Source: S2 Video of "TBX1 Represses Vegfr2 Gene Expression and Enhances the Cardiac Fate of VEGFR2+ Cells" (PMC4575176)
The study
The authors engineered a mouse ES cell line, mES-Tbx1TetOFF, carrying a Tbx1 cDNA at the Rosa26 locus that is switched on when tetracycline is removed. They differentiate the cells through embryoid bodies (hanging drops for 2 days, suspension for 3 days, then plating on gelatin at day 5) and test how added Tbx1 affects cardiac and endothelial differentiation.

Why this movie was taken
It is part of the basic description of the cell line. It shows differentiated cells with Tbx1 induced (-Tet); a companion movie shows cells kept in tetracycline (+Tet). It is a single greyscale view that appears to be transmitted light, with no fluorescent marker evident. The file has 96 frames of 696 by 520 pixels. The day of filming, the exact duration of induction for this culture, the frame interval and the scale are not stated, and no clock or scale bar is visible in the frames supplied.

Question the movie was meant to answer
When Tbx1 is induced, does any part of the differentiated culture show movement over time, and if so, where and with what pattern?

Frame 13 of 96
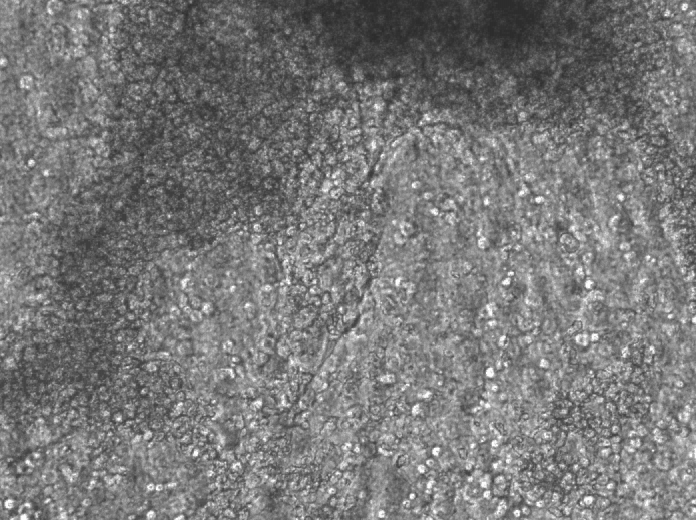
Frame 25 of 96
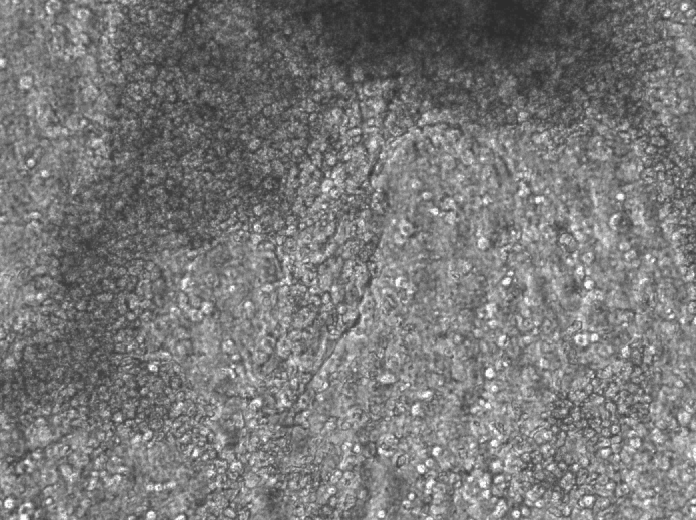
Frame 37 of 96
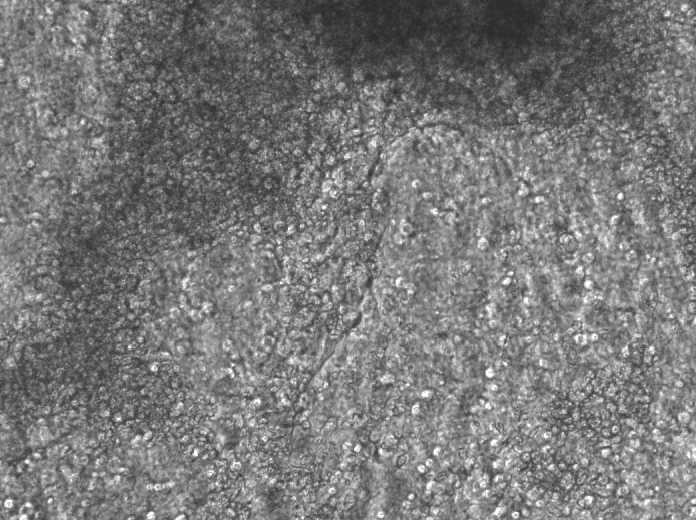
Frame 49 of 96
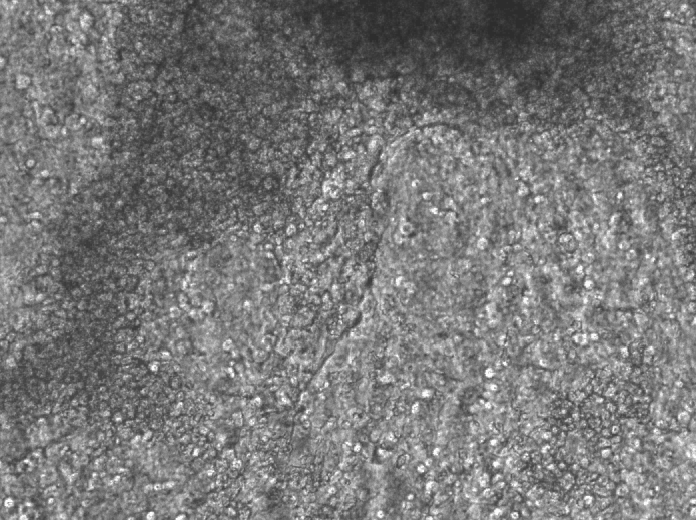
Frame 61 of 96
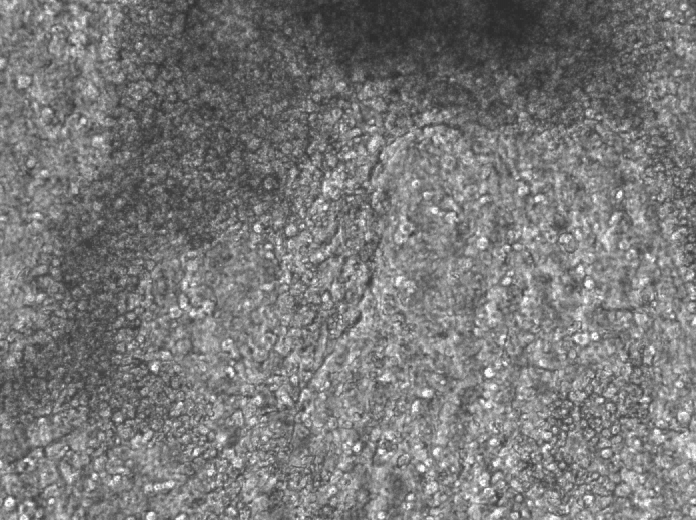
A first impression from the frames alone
One localised strand twitches repeatedly, with its two halves converging on its own middle, while Tbx1 is induced. By full-rate comparison in the earlier notes, the strand shortens at frames 7, 20, 57, 64 and 77 and is back one frame later, with the same axis and the same fixed middle each time. The sheets at frames 17, 20 and 22 agree with a small there-and-back shift of the strand edge beside still loose cells in the central sheet. Established knowledge: spontaneous, coupled contraction in plated embryoid bodies is usually from cardiomyocytes. Inference: the shortening cells lie within the strand, and Tbx1 induction has not abolished contractile tissue in this field. Cardiac identity is unmarked.

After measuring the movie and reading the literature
Beating strand in Tbx1-induced culture, already reported
In the one Tbx1-induced field filmed, a strip of cells shortens from both ends in five separate frames and springs back each time, which is the "pulsing" the authors already report, and the uninduced companion culture pulses too.

What cannot be tested comes first: the movie carries no calcium signal, no muscle protein, no TBX1 stain and no clock. Cardiac identity, beat rate and any effect of Tbx1 on beating are therefore out of reach, and only one field per condition exists.

What is seen is plain. In one strand of crowded cells, the upper part moves down and the lower part moves up in all five named frames, 7, 20, 57, 64 and 77. At frame 7 the movements are 4.15 and 2.94 pixels; at frame 77 only 0.38 and 0.31. The neighbouring sheet moves 0.1 pixel or less, and the strand is essentially back one frame later. No other scorable frame shows the pattern above threshold. A stage bump or splice would not move two halves of a strand in opposite directions beside still tissue.

Some measurements go against the first account. Frame 77 is marginal: its simple shortening, 0.31 pixel, equals the largest among 84 quiet frames, although the whole-field pattern still picks it out. The "same fixed middle" does not hold as a single point. The place where motion reverses lies near y = 304-315 in three events, but at 234 in frame 20 and 338 in frame 77. The smoothed centre of convergence is steadier, y 268-295, because a broad middle zone barely moves. That zone also slips sideways, and a strip at lower left is drawn toward the strand in every event. The apparent fall in strength is strict in one measure and not in another.

The simplest reading is a beating patch of cardiomyocyte-like cells, sampled too sparsely to follow each beat. Comparable mouse embryoid bodies beat about 50-70 times a minute, and the spacing of the events is no more regular than chance. A shifting reversal point would fit different phases of the beat or different cells taking part, but this is inference; some passive pulling is not excluded.

The uninduced companion movie behaves alike, with 12 contraction frames of 94 in one region. It is a second positive case and cannot serve as a still control.

The source paper already says that both induced and uninduced cells became beating cells, and its legend for this movie says pulsing with TBX1 induction. Its figures on this culture show expression, cytometry and clones, with no measure of beating. Mapping motion about a beating focus is established practice. The contraction is real, expected and reported, so interest is low.

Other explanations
1. Stage bump, focus jump or splice: excluded for the clear events. Sheet 0.1 px or less while the two halves move oppositely; no duplicates. Under 1%.

2. Passive pulling by a source outside the strand: unlikely, as both ends move inward, but the shifting reversal point and the co-moving lower-left strip leave some room. About 4%. The lower-left motion itself may be passive or coupled; not resolved.

3. Non-cardiac muscle: not excluded, as no marker or speed is available. About 7%; the paper detects Acta2 in related cells.

4. Real weakening over the movie: template amplitude falls in order, but direct shortening does not fall strictly (frame 57 0.90, frame 64 1.02) and S1 is largest late, at frame 84. The relaxed strand ends drift almost together (-2.7 and -3.2 px), so progressive shortening is not the cause. Random phase sampling does as well. About 15%.

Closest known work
PMC4575176 (opened): the same movie, with pulsing reported in both conditions. Left over: only the frame list and displacement numbers, which add no new biology.

PMC5744947 (opened at passages on beating): wild-type mouse ES embryoid bodies beat at about 50 per minute at days 11-12 and 60-70 at days 15-16. Same phenomenon; differs in gene (Map3k7) and in counting rates.

PMC3984432 (opened at passages): displacement mapping of 13 single human iPS cardiomyocytes at 30 frames per second about a "beating focus". Same kind of measurement; differs in cells and adequate frame rate.

PMC6176997 (search abstract only): Tbx1 represses Mef2c; background.

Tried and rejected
Hidden weaker events in quiet frames: none above 4 MAD. Rhythm: intervals 13, 37, 7, 13 have CV 0.66 against a median of 0.67 for random placement. Fixed middle as a single point: rejected by the reversal-point test; that test also gives narrow ranges in some quiet frames, so its intervals understate the uncertainty. Strict decline: present in the template score, absent in direct shortening. Progressive shortening of the relaxed strand: not found; kymographs show event marks along the strand only. Event counts, 5 (-Tet) against 12 (+Tet): not usable as a Tbx1 effect, one field each. A first displacement script failed on a library argument, replaced by a check.

